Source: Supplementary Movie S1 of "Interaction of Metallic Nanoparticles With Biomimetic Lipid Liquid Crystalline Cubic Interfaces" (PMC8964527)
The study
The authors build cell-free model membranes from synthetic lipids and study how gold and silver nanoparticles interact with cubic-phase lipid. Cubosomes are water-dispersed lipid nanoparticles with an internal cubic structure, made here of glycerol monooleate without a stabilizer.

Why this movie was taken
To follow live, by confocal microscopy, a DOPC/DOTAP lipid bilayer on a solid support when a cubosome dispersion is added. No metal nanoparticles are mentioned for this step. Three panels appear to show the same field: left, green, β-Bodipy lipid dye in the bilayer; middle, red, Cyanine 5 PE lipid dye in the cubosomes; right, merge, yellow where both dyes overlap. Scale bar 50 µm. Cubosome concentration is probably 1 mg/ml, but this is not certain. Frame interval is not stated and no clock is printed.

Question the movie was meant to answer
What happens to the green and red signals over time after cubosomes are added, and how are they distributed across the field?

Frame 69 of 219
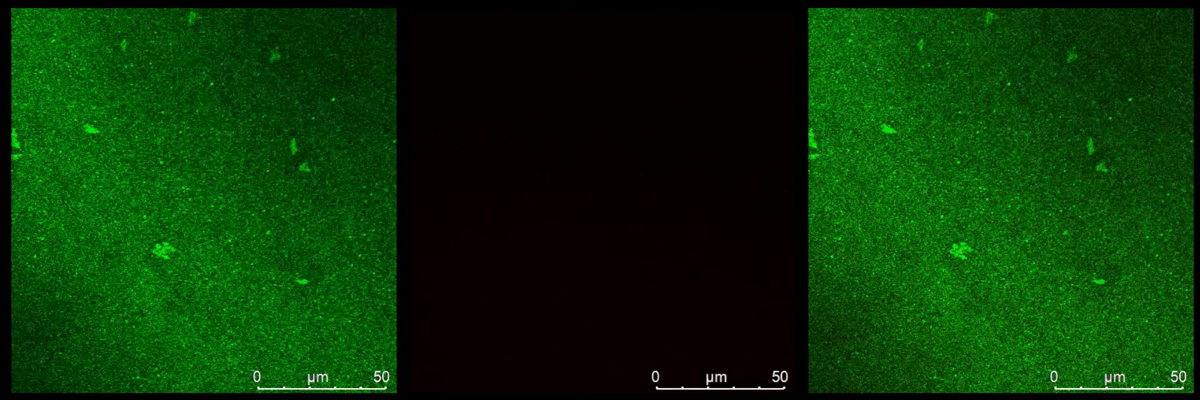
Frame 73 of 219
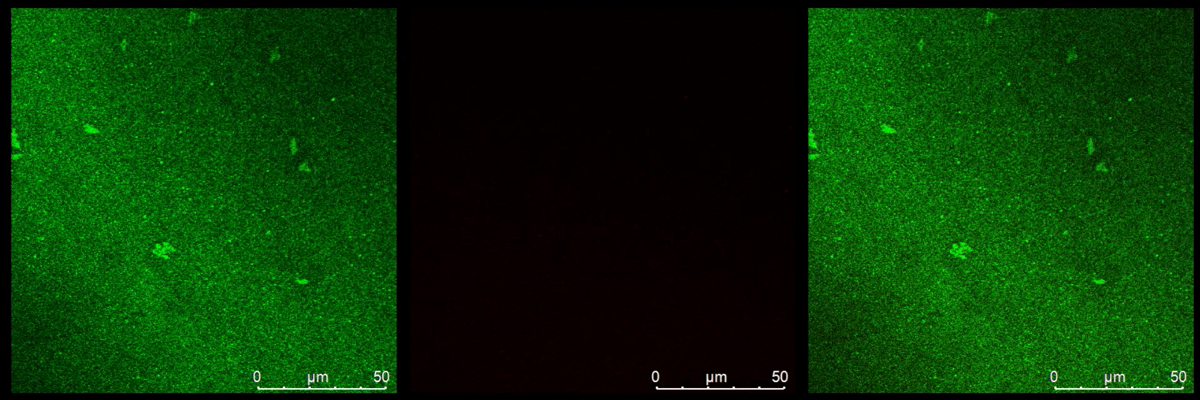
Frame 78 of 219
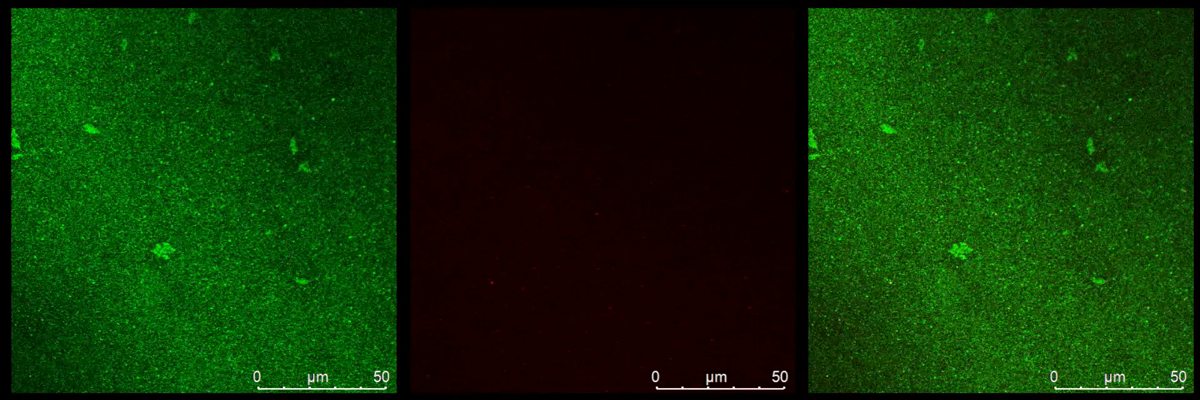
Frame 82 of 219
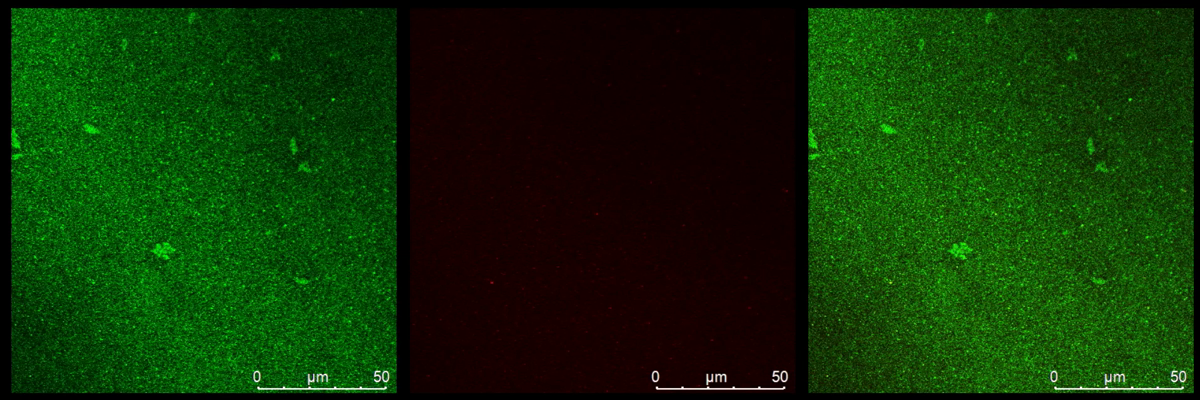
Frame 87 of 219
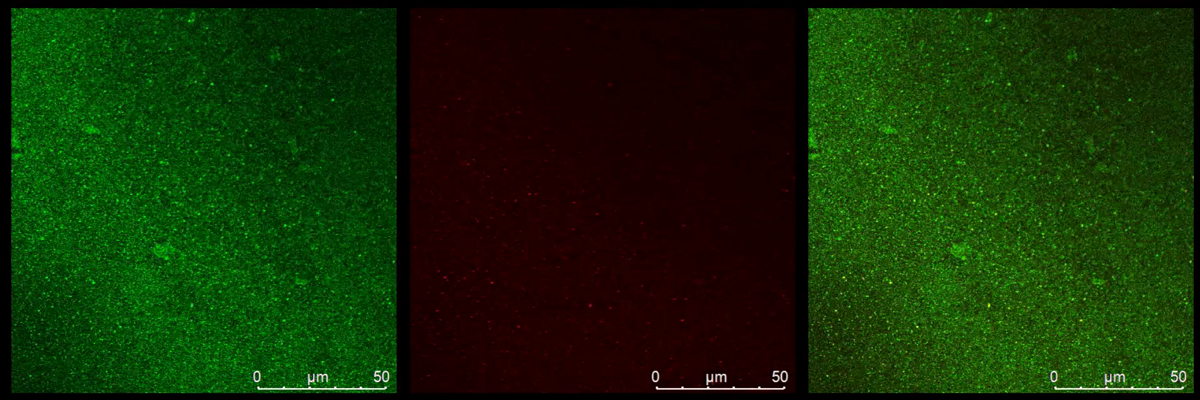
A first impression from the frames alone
Haze levels off as sites multiply: possible lateral-pressure relief by a confined bilayer. Frames: Cyanine 5 PE rises first as a diffuse haze (69-87), which my notes measured levelling off at about 95-103, while sites multiply and keep gaining; β-Bodipy between sites then falls. Known from other work: supported bilayers under lateral compression can expel lipid as buds or tubes. Inference: glycerol monooleate inserting into a bilayer that cannot expand sideways raises its lateral pressure until excess area leaves the plane at many places. This differs from a purely compositional solubility limit, although both predict a haze plateau.

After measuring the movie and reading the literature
Membrane fills with cubosome dye, then spots grow
In two movies, dye from added fatty particles spreads through an artificial membrane until it nearly stops rising, at about the time many spots appear and gather both dyes; this fits a membrane that has filled up, but the movies cannot show whether sideways pressure pushes lipid out.

Whether pressure drives this cannot be tested here: no patch with free edges, no composition, mass or tension was recorded. What can be checked is the order of events, and it holds.

Red dye from cubosomes first appears as an even film in the membrane. In Movie 1 the film between spots rises from frame 66, reaches 31-32 grey levels by about frame 96-100 and stays there to frame 136, while spots go from 186 at frame 85 to 1721 at frame 100 and then hardly increase. In 49 of 49 tiles the film gains far less after local spot onset than before (median +5% against +51%). Movie 2, at lower dose, gives 42 of 42. That is two of two movies; tiles are not independent. Merge panel, grey level and distant pixels argue against an artefact.

One measurement went against a stronger claim. Spot onset and film plateau sweep across the field together, but once position is accounted for the Movie 1 correlation vanishes (-0.07 to 0.05). A shared delivery front explains the matching map. What still suggests a limit is that whole-field red keeps rising after the film stops.

The first reader's order also needs correcting. Green does not fall only after the haze: at least 20% is lost before local onset in 40 of 49 tiles.

The nearest known work, PMC6776645, describes monoolein cubosomes fusing into a supported bilayer until it saturates, after which attached cubosomes persist, gather green bilayer dye and release red dye. Saturation therefore needs no new mechanism, and I put it at about 55%. Against it, the film-to-green ratio at onset differs about eightfold between movies, though gain and dye loading are unknown. Pressure relief, about 15%, is a known idea for monoglycerides on confined bilayers; early green loss and fading of bright patches before the burst fit it poorly, but dye exchange could explain both. Raised spots at 30 min fit either.

The source paper reports reddening and then spots, credits exchange at docking, and reads the spots as single repelling cubosomes. Even spacing and persistent early spots in Movie 1 agree; gradual near-synchronous growth agrees less; in Movie 2 early spots rarely become sites. Figs 3, 4, 6, 7, 8, S10 and S11 contain no haze curve.

What remains new is the timing across a field on a cationic bilayer, in two movies. The cause stays open.

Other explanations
1. Lateral-pressure relief (about 15%). FOR: gradual growth, green gathered into raised sites; monoglycerides bud supported bilayers, and such changes are ascribed to confinement and strain relief (PMC9148023, PMC9626702). AGAINST (inference): at least 20% of green is gone before onset in 40 of 49 tiles, awkward for a sealed sheet; bright patches fade just before the burst (contrast 60 at frame 78, 34 at 87, 27 at 92). Dye exchange could explain both. Untested: tension, edges, mass.
2. Authors' view: docked, mutually repelling cubosomes after fast exchange (about 20% as the whole story; overlaps saturation). FOR: even spacing; Movie 1 early spots persist (68-85% to the next update, frames 78-96) and 54-74% coincide with final sites against 28% chance (frames 83-92). AGAINST: near-synchronous gradual growth; almost no new sites after about frame 105; Movie 2 early spots rarely coincide with final sites (27-29% against 18%), although many of those peaks may be haze noise.
3. Shared delivery front without causal link between haze limit and sites (about 5%). FOR: partial correlation about 0 in Movie 1. AGAINST: whole-field red keeps rising after haze stops, so supply had not ended.
4. Artefact (about 5%): codec, clipping, blur, bulk dye. Against: merge panel, level far below 255, pixels far from sites, haze following the green plane (r 0.64, 0.96). After about frame 150 site blur contaminates haze; a true decline may be hidden.

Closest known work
NEAREST: PMC6776645 (opened). Same: monoolein cubosomes fuse with a supported bilayer first, the bilayer saturates, attached cubosomes then persist, green bilayer dye gathers in them and red dye enters the bilayer. Differs: DOPC/DOPS/cholesterol, single-event TIRF. It cites a steady-state bilayer of about 72% cubosome components (cited papers not opened). LEFT AS NEW: only the time order across a whole field on cationic DOPC/DOTAP, i.e. haze flattening during a near-synchronous burst of sites, with green loss beginning earlier, in 2 movies.
PMC9148023 (opened): budding and tubules tied to confined bilayer geometry and strain relief; same proposed mechanism, no cubosomes, other lipids.
PMC9626702 (opened): monoundecanoin buds supported bilayers above its CMC; QCM-D, no two-dye imaging.
PMC3245222 (search listing only): mechanically imposed strain in supported bilayers.

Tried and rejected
Claim that local plateau timing proves a local link: withdrawn after partial correlations. Codec freeze, clipping and blur as cause of the plateau: not supported. Movie 2 onset by fixed red threshold: rejected, haze texture crossed it. Movie 1 parts of checks and Movie 1 green columns of a check: discarded for wrong panel offset; repeated correctly in a check (registration r 0.95). A check ran out of memory, rerun as 29. Common haze threshold: untestable with unknown gain, and the raw numbers disagree. Searches for confined-bilayer area regulation and lipid caps gave no direct match.

